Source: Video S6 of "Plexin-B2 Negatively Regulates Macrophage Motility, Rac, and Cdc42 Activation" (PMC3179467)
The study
The authors ask what the cell surface receptor Plexin-B2 does in mouse immune cells, mainly macrophages. Mice lacking it do not survive after birth, so wild type mice were irradiated and given Plxnb2−/− or wild type fetal liver cells; macrophages were then grown from bone marrow in L929 medium for six days.

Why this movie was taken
It is the Plxnb2−/− example of an in vitro wound (scratch) assay; Video S5 is the wild type counterpart. One million macrophages were plated per well of a 12-well plate in complete DMEM (10% serum), rested overnight, and scratched with a 200 µl pipette tip. Single greyscale panel, transmitted light (looks like phase contrast), no fluorescent marker; Olympus IX-70 inverted microscope. The cell-poor vertical band in the first frame is presumably the scratch. Images every 10 min for 24–48 h; 145 frames would be about 24 h if none were dropped. No clock or scale bar; time from scratching to the first frame is not given.

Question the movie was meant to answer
How do macrophages lacking Plexin-B2 behave around a scratch, and how does the area of the scratch change, if at all, over time?

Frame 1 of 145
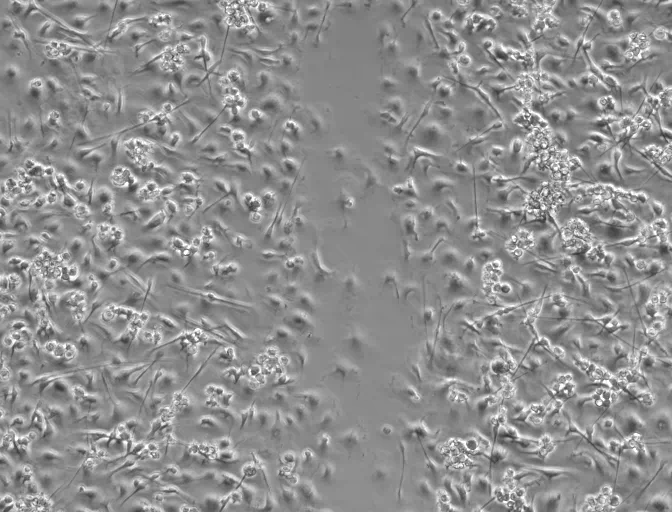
These are bone marrow-derived macrophages lacking Plexin-B2, grown out in L929 medium, whose M-CSF drives their survival, proliferation and motility. Unlike an epithelium, macrophages have no stable junctional sheet, so they generally enter a gap as individuals: Rac-driven actin protrusion extends the front while Rho-driven myosin contraction retracts the rear. Plexin-B2 is a semaphorin receptor; in other cells, plexins restrain Ras-family GTPases and integrin adhesion, and B-type plexins also activate RhoA through bound RhoGEFs. Losing it could therefore shift protrusion, adhesion or retraction, and the scratch tests whether that changes how macrophages fill open substrate.

The population is mixed. Many cells lie flat and spread, others are spindle-shaped with long, thin processes, and refractile round cells sit in clumps, especially away from the scratch. The round cells are weakly spread; they may be loosely attached, dividing or dying, which one frame cannot distinguish. The scratch is still largely open, with irregular margins of separate cells rather than a continuous front. A few spread cells already lie inside it, either survivors of the pipette tip or early migrants, since the delay before imaging is unknown. Closure could later reflect migration, proliferation or spreading, and only the wild type movie can show what Plexin-B2 contributes.

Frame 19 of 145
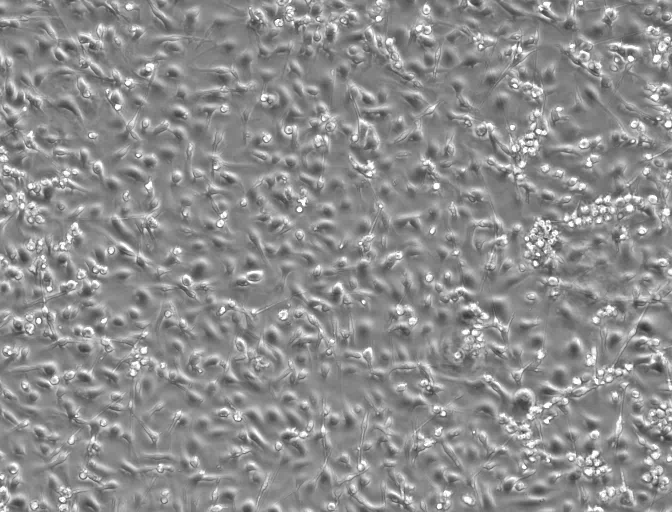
The Plxnb2−/− macrophages have filled the scratch, mainly by migrating. Bare substrate falls from about two thirds of the scratch band to about a third by frame 3 and a tenth by frame 7 (about an hour if no frames were dropped), when only a small pocket near the middle remains; by frame 10, about 1.5 h, no continuous gap is left. That is too fast for proliferation, since cultured macrophages take most of a day or longer to double, and spreading alone would not supply so many new cell bodies. Rapid rounds of protrusion and rear retraction therefore evidently work without Plexin-B2. Random motility down a density gradient, perhaps with contact repulsion from crowded neighbours, could be enough without a wound-specific cue.

Closing the gap is not yet evening out the culture. At frame 10 spread cells cover about three quarters as much of the former scratch as of its flanks, and about nine tenths by frame 19. Round cells lag behind: they are less than half as abundant there at closure and about four fifths by frame 19, as expected if they attach weakly and are carried in rather than crawl in. The largest round-cell clump holds together for about 1.5 h, then parts. Focus changes make fine processes hard to compare. Over the same frames the companion wild type scratch, which began wider, still keeps about a fifth of its band bare, so closure here looks faster than normal in this one pair.

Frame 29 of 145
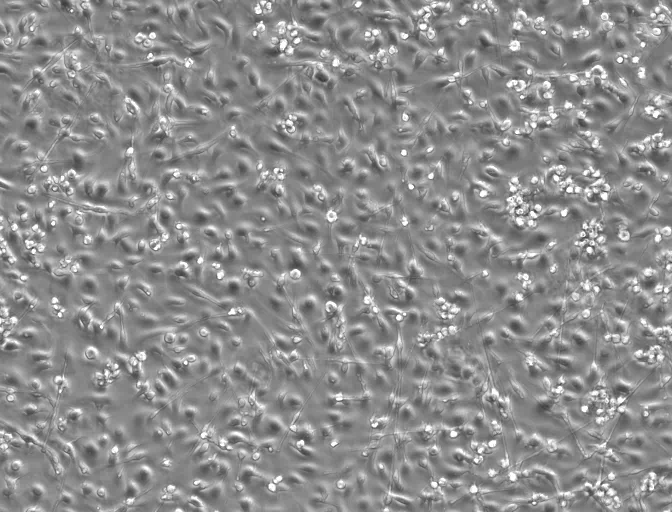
The Plxnb2−/− macrophages keep moving after closure but no longer change the overall cover. Over these 10 frames (about 1 h 40 min) no gap reopens, and spread cells are now as dense in the former scratch as beside it. Their pattern is almost completely rearranged from one frame to the next, too fast for single cells to be followed in this crowd, yet the average displacement is close to zero. With the density difference among spread cells essentially gone, random migration produces turnover without net flow, which fits the earlier idea that no wound-specific cue is required. Cells still extend and withdraw long, thin processes, so protrusion and retraction continue. The apparent rounding in the current frame is mostly a focus change.

The round cells are the more organised part, and are still somewhat fewer in the former scratch than in the flanks. On one flank, a row beside a compact clump gathers into a second clump within about 20 min, joins the first loosely, then separates into clusters again. The round cells probably stick to one another or to elongated cells beneath, which tow them as they move. Their viability remains unclear, and any role for Plexin-B2 loss needs the wild type.

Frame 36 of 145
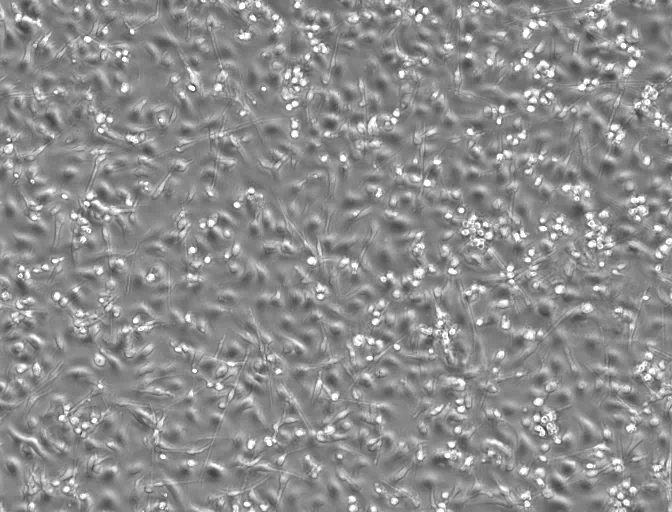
The Plxnb2−/− macrophages remain in a closed, steady state. Over these seven frames (about 70 min) no gap reopens in the former scratch, and spread and spindle cells keep changing neighbours without net flow, so motility outlasts the density difference it erased. The many bright round cells now are not a wave of rounding or death, because much of the change comes and goes with focus.

The clumps hold together as they travel. On the more heavily clumped flank, one compact clump drifts steadily about its own width toward the former scratch. Another, farther along that flank, appears to shift farther, mostly within 20 min, while a neighbouring clump barely moves. The row beside the first clump loosens. Such independent movement argues against stage drift and fits towing by motile cells beneath, though currents in the medium could nudge loosely attached cells. At some focal planes the round cells are sharp while the spread cells blur, so many probably sit on or above the spread layer.

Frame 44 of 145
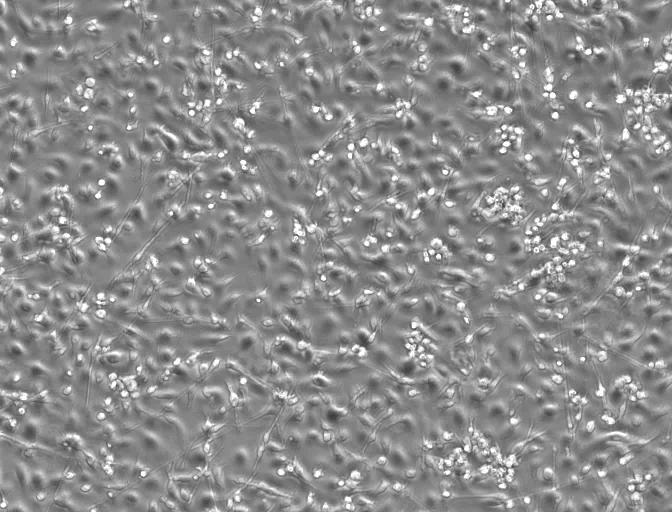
The Plxnb2−/− macrophages keep the former scratch filled while the round cells on one flank gather into larger clumps. Over about 80 min, two compact clumps on that flank draw closer as a smaller group between them joins the second. About 10 min after this peak the second clump loosens into an open string, lying among elongated cells, while the first stays compact. Farther along the same flank, a clump drifts toward the scratch as a row of round cells collects beside it, and together they form a broad aggregate.

Gathering of existing cells explains this better than division, which is too slow. Motile cells beneath probably carry sticky round cells into one another; contacts then hold or give way as the carriers separate. Macrophages crowding around dying cells to engulf them is another possibility, but no uptake is visible. Elsewhere, spread and spindle cells keep changing neighbours without net flow, so the clumping is local and does not alter closure.

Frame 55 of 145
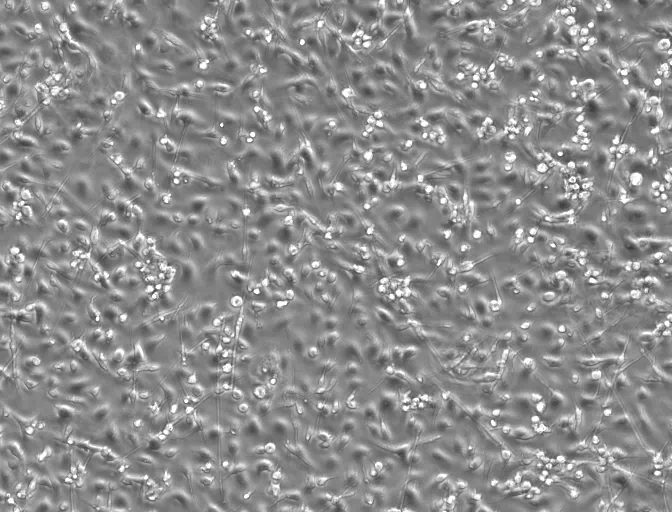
The Plxnb2−/− macrophages keep the former scratch filled, and their round-cell clumps prove reversible rather than steadily growing. Over about 110 min, the loosened clump and its compact neighbour join into a bridge within 20 min, then contract into one broad aggregate by about 50 min. That aggregate next stretches into a branched shape with arms along elongated cells, and now is a smaller clump with a string of round cells above it. Pulling by motile cells beneath, against weak adhesion between round cells, would explain both merging and fraying.

The broad aggregate farther along this flank also loosens, while round cells gather into a compact clump on the opposite flank, mostly in the last 20 to 40 min. Clumping is therefore less confined to one flank than I suggested. A few larger round cells could be mitotic, swollen or dying; one apparently stays round for about an hour without visibly dividing. Spread and spindle cells still move without net flow.

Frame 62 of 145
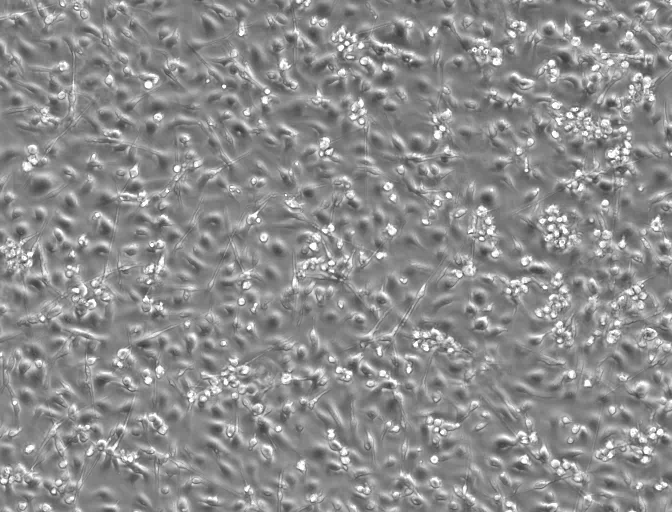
The Plxnb2−/− macrophages keep the former scratch filled while round cells on the more heavily clumped flank regroup again. The small clump there first broadens into a two-part aggregate within about 20 min. It then tightens into a rounded cluster by about 50 min and holds that compact form for the last 20 min or so. Nearby, separate small groups line up into a ragged band and become a second broad aggregate, as a smaller clump gathers on the side toward the scratch.

A clump that rounds up and persists suggests that adhesion among its cells now outweighs the pull of motile cells beneath. The opposite-flank clump loosens meanwhile, so that balance is probably local and depends on how carrier cells happen to move. Round cells also collect loosely near the middle of the field, in or beside the former scratch, so clumping is not restricted to the flanks. Spread and spindle cells still change neighbours without net flow.

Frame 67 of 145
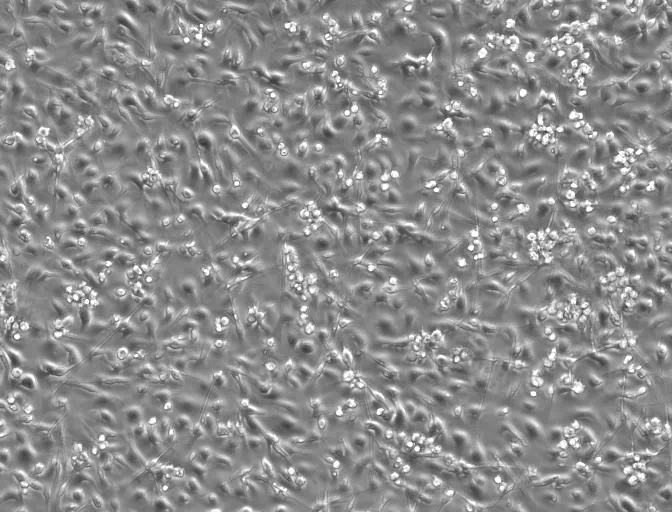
The Plxnb2−/− macrophages keep the former scratch closed while their round-cell clumps split and re-form over about 50 min. On the more heavily clumped flank, the broad aggregate divides into two within 10 to 20 min, and the daughter clumps then draw apart, each staying fairly compact. This probably happens when motile carrier cells beneath leave in different directions: contacts break at the weakest point, but round cells within each part stay stuck together.

The rounded cluster there loosens by about 20 min, then tightens again. My earlier idea that its adhesion now outweighs pulling was too strong, since the balance shifts within minutes. Near the middle of the field, the loose collection pulls out into a long string within 20 to 30 min and later shortens into a narrow column, probably following elongated cells. A small clump on the opposite flank re-forms and persists for about 30 min. Spread and spindle cells still change neighbours without net flow, so clumping remains separate from closure.

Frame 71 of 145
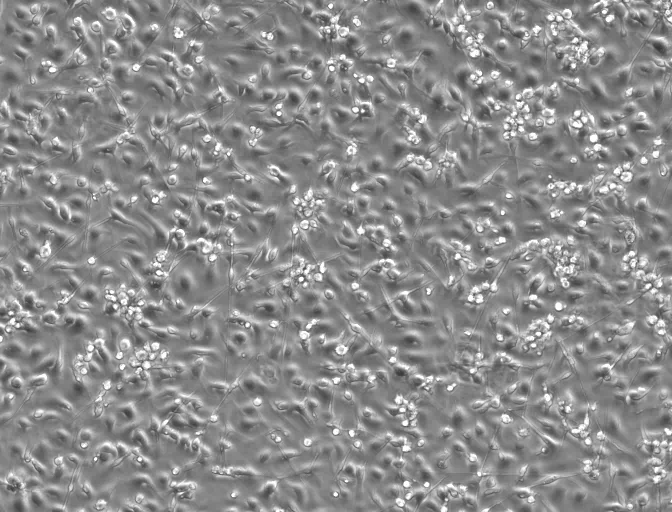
The Plxnb2−/− macrophages keep the former scratch filled, and over about 40 min their round cells gather on both flanks, so the clumping is now clearly a property of the whole culture. On the opposite flank, the persistent clump drifts about its own width toward the former scratch without breaking up. Below it, scattered round cells line up in a row by about 30 min, then draw into a compact clump with a smaller group alongside.

On the more heavily clumped flank, one compact clump holds for about 20 min, stretches, then broadens in the last 10 to 20 min as neighbouring round cells join it. A loose group nearby unravels into a row reaching toward the next clump. Near mid-field, the narrow column shortens into a compact cluster. Rows probably form where round cells ride on elongated carriers, and they collapse when those carriers retract or converge. This fits passive transport plus weak adhesion, though attraction between cells remains possible.

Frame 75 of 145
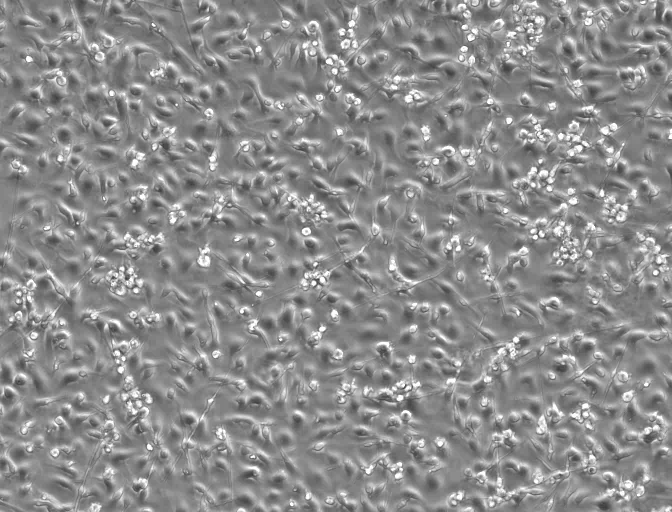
The Plxnb2−/− macrophages keep the former scratch filled, and over about 40 min their round-cell clumps are remodelled without net growth. On the more heavily clumped flank, a row of round cells draws into two clumps within about 10 min, and these then move apart. The clump nearest them, toward the far end of the flank, tightens over the same 10 min, opens into an arc by about 30 min and ends as loose groups. Another clump trails a chain of round cells that shortens into it between about 20 and 30 min.

On the opposite flank, one clump stays compact while its neighbour, which had just gathered, is drawn out into a column. Such different fates side by side point to local pulling, probably by motile cells beneath, rather than a culture-wide change in adhesion. This weakens attraction as the sole explanation, though it could still help cells gather. The two mid-field clusters largely hold their places, and spread cells still change neighbours without net flow.

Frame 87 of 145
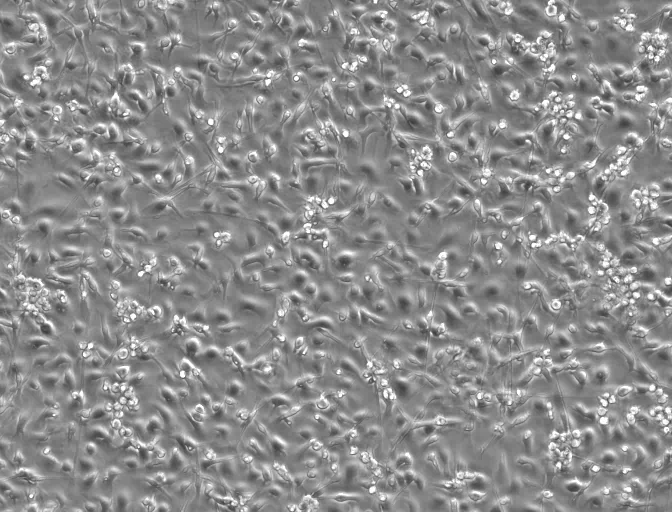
The Plxnb2−/− macrophages keep the former scratch filled over about 2 h, while round-cell clumps on both flanks persist longer than their recent rapid remodelling suggested. On the more heavily clumped flank, one clump rounds up within about 20 min and stays together for an hour or so as it drifts away from the scratch. It then spreads over the last 40 min into an elongated band. Other clumps have drifted toward the scratch, so this one argues against a wound-directed pull.

On the opposite flank, two clumps last throughout with little net movement: the group farthest from the scratch becomes more compact, and the column drawn out earlier stays recognisable. A clump between them stretches toward that column, then separates. Larger clumps probably survive because each cell has several weak contacts, until carriers beneath pull in different directions.

One mid-field cluster also persists, while the other disperses. Spread and spindle cells keep changing neighbours without net flow; small bare patches among them probably reflect this turnover rather than reopening.

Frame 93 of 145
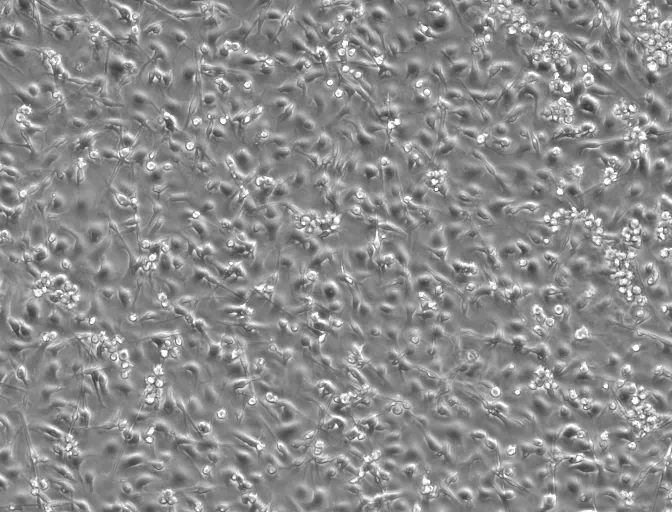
The Plxnb2−/− macrophages keep the former scratch filled over about an hour, while their round-cell clumps are again remodelled without net growth. On the more heavily clumped flank, a row of round cells draws into a compact clump within about 10 min. It parts into two linked groups by about 30 min, then strings out toward the elongated band below. That band tightens by about 50 min, and in the last 10 min the two link into a chain. Bridges like this probably form when carriers beneath one clump extend toward another, rather than by new cells being added.

On the opposite flank, the clump farthest from the scratch loosens by about 30 min, lines up as a row, then regathers by about 60 min. Lasting contact therefore does not protect a clump from pulling, but nor does fraying scatter its cells far. The neighbouring column shifts toward the scratch and then splits. Two mid-field clumps hold together, one tightening and one turning into a horizontal row. Spread and spindle cells still show no net flow.

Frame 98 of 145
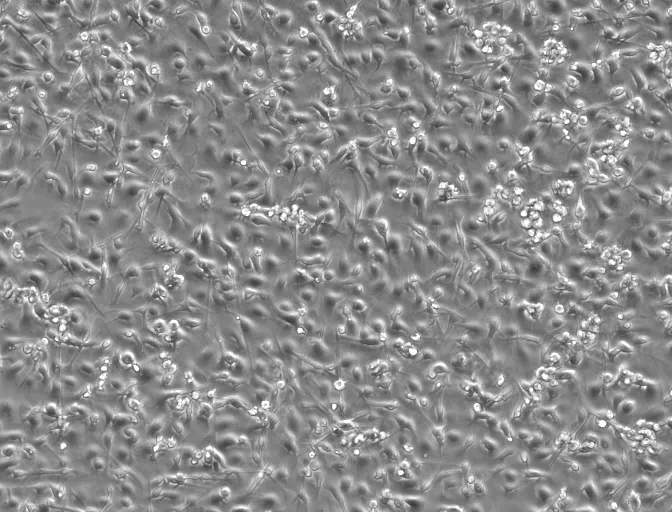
The Plxnb2−/− macrophages keep the former scratch filled over about 50 min, while the bridge between two round-cell clumps on the more heavily clumped flank proves short-lived. Within about 10 min the chain breaks. Its upper part gathers into a clump that stretches diagonally for the next 30 min or so, then broadens abruptly in the last 10 min with small groups beside it. The lower band meanwhile parts into two clumps. Probably carriers beneath hold the stretched clump under tension until one retracts or detaches, letting adhesion between round cells draw it back together. Farther along this flank, a row likewise resolves into two compact clumps in the last 20 min.

On the opposite flank, the clump farthest from the scratch persists, but the column and its neighbour first link, then fray into scattered small groups. The mid-field row tightens briefly and is drawn out again. These opposite outcomes again favour local pulling over a culture-wide rise in stickiness. Spread and spindle cells still show no net flow.

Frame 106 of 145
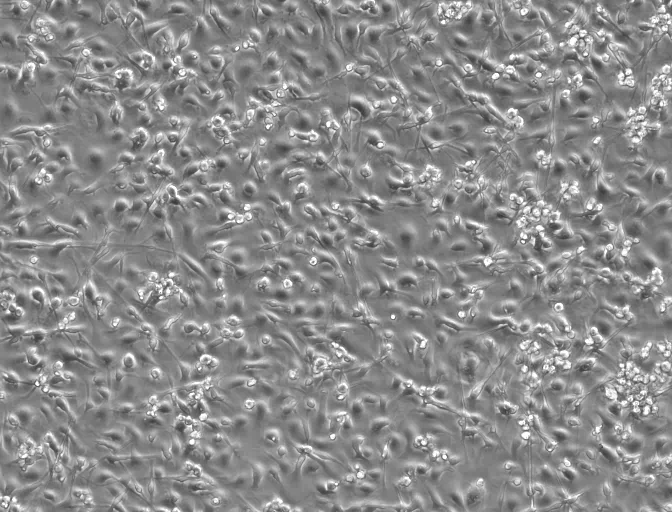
The Plxnb2−/− macrophages keep the former scratch filled over about 80 min, while their round cells merge, split and re-merge. On the more heavily clumped flank, the clump that had just broadened joins the small groups beside it within about 10 min. It stretches into a diagonal band by 30 min, then parts into two clumps by about 50 min. One loosens and regathers in the last 10 to 20 min, beside its smaller partner. Farther along, round cells strung out diagonally contract into one large aggregate between about 50 and 70 min, probably as carriers beneath converge or retract. Gathering at that speed fits recruitment of existing cells, not division.

On the opposite flank, the long-lived clump farthest from the scratch no longer holds together, so its persistence was only temporary, while small groups nearer the scratch gather into a compact clump. The mid-field row shortens into a cluster, then dwindles, perhaps as carriers take cells away. Spread and spindle cells still show no net flow.

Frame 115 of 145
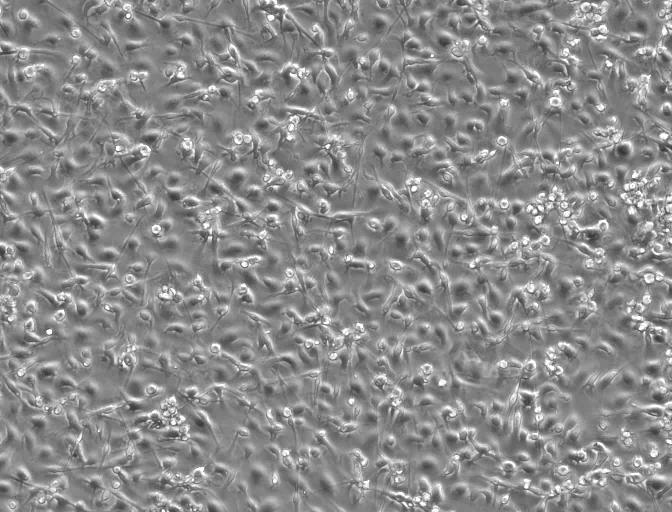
The Plxnb2−/− macrophages keep the former scratch filled over about 90 min, while clumps on the more heavily clumped flank follow different fates side by side. One clump stays in place throughout. It lengthens within about 10 min, tightens, takes in small groups beside it by about an hour, and finally opens into a loose arc. Beside it, scattered round cells gather into a second clump within about 30 min, which becomes compact and persists. Another clump, farther along, holds for about 70 min, then dwindles. Carriers beneath probably converge under one clump while separating under its neighbour.

The large aggregate that had just formed on this flank moves toward the edge of view and is gone by the end, so dispersal cannot be separated from departure. On the opposite flank, one clump shrinks while another becomes compact. Round cells at mid-field thin out, then regather loosely. Spread and spindle cells still turn over without net flow, so motility continues long after closure.

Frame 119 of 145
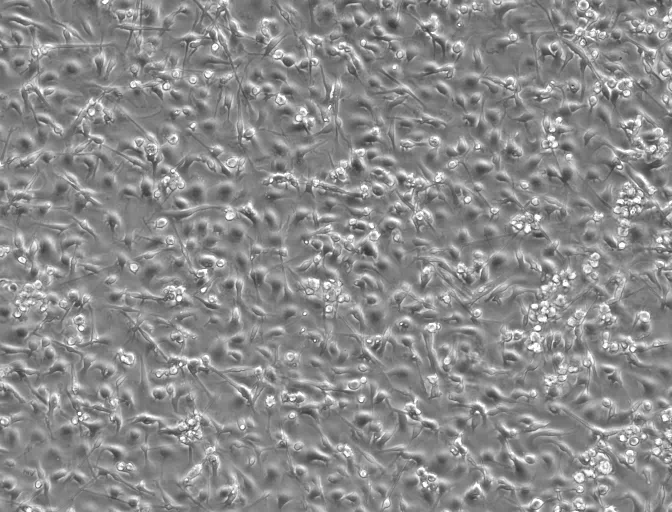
The Plxnb2−/− macrophages keep the former scratch filled over about 40 min, while round cells are passed from one clump to another. On the more heavily clumped flank, the loose arc parts into two groups within about 10 min. One tightens and stays compact. The other moves away, lines up with small groups farther along by about 30 min, and gathers with them into a broad diagonal band in the last 10 min. Partner exchange like this fits weak, reversible adhesion, probably with motile carriers beneath pulling one part of a clump away and delivering it to the next.

A neighbouring clump nearer the edge of view holds together throughout, finally trailing a short column, so the pulling remains local. On the opposite flank, round cells gather loosely near the edge of view by about 30 min, while the clump nearer the scratch persists. Mid-field round cells also regather into a cluster. Spread and spindle cells still change neighbours without net flow.

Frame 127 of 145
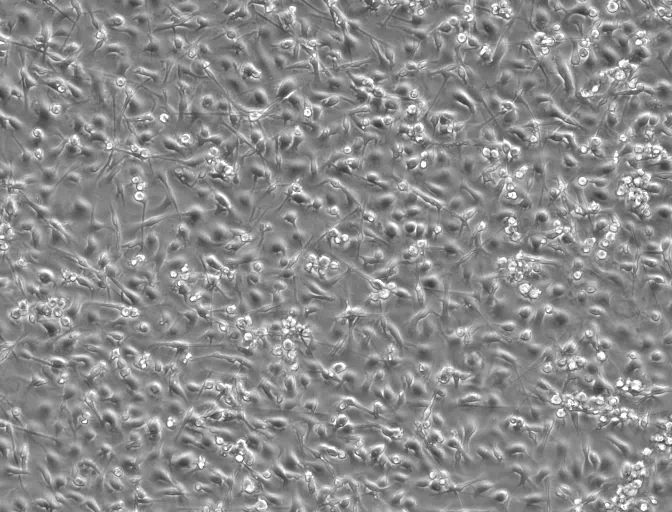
The Plxnb2−/− macrophages keep the former scratch filled over about 80 min, while neighbouring round-cell clumps persist, disperse or reassemble. On the more heavily clumped flank, the clump near the edge of view stays together throughout, first losing its trailing column as it becomes compact. A small clump beside it draws out into a band within about 30 min, then breaks into loose groups. The broad diagonal band shrinks to a compact clump by about 30 min, becomes a short row by 50 min, and broadens again by 70 min. Between these, strung-out cells gather by about 50 min and part again within 20 min.

Clumps only a few cell widths apart therefore behave differently, which fits carriers beneath acting independently on weakly adherent cells. Farther along, round cells end as a long horizontal chain. On the opposite flank, a clump toward the scratch tightens early, then loosens, while one farther away persists. Spread and spindle cells still turn over without net flow.

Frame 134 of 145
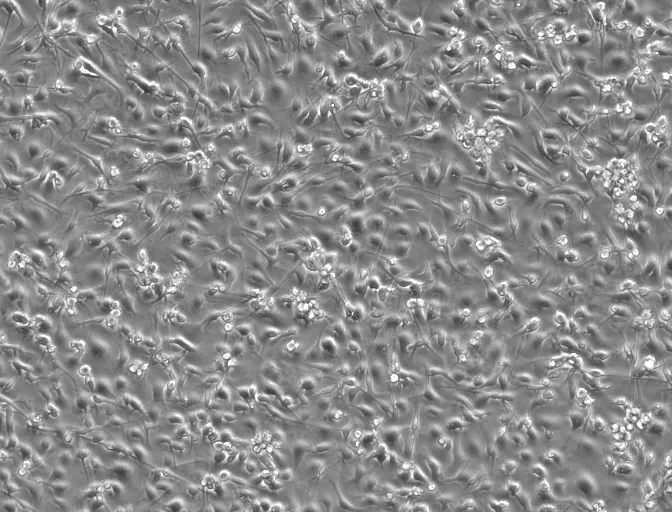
The Plxnb2−/− macrophages keep the former scratch filled over about 70 min, while round cells again change partners without net clump growth across the field. On the more heavily clumped flank, loose groups string together within about 10 min and tighten into a compact clump by 40 min. That clump sheds a small fragment as it drifts toward the scratch, then fuses with a group ahead of it in the last 10 min. The long-lived clump near the edge of view never breaks up; a smaller group approaches from about 40 min and ends as a tail attached to it. Both clumps enlarge by capturing existing cells, too fast for division.

Farther along, the long horizontal chain breaks up early and ends partly as a compact clump. Between mid-field and the opposite flank, separate clumps are drawn into another long chain by 40 min, which breaks up again over the last 20 to 30 min. Such chains probably follow elongated carriers and last only while those stay aligned. Spread and spindle cells still turn over without net flow.

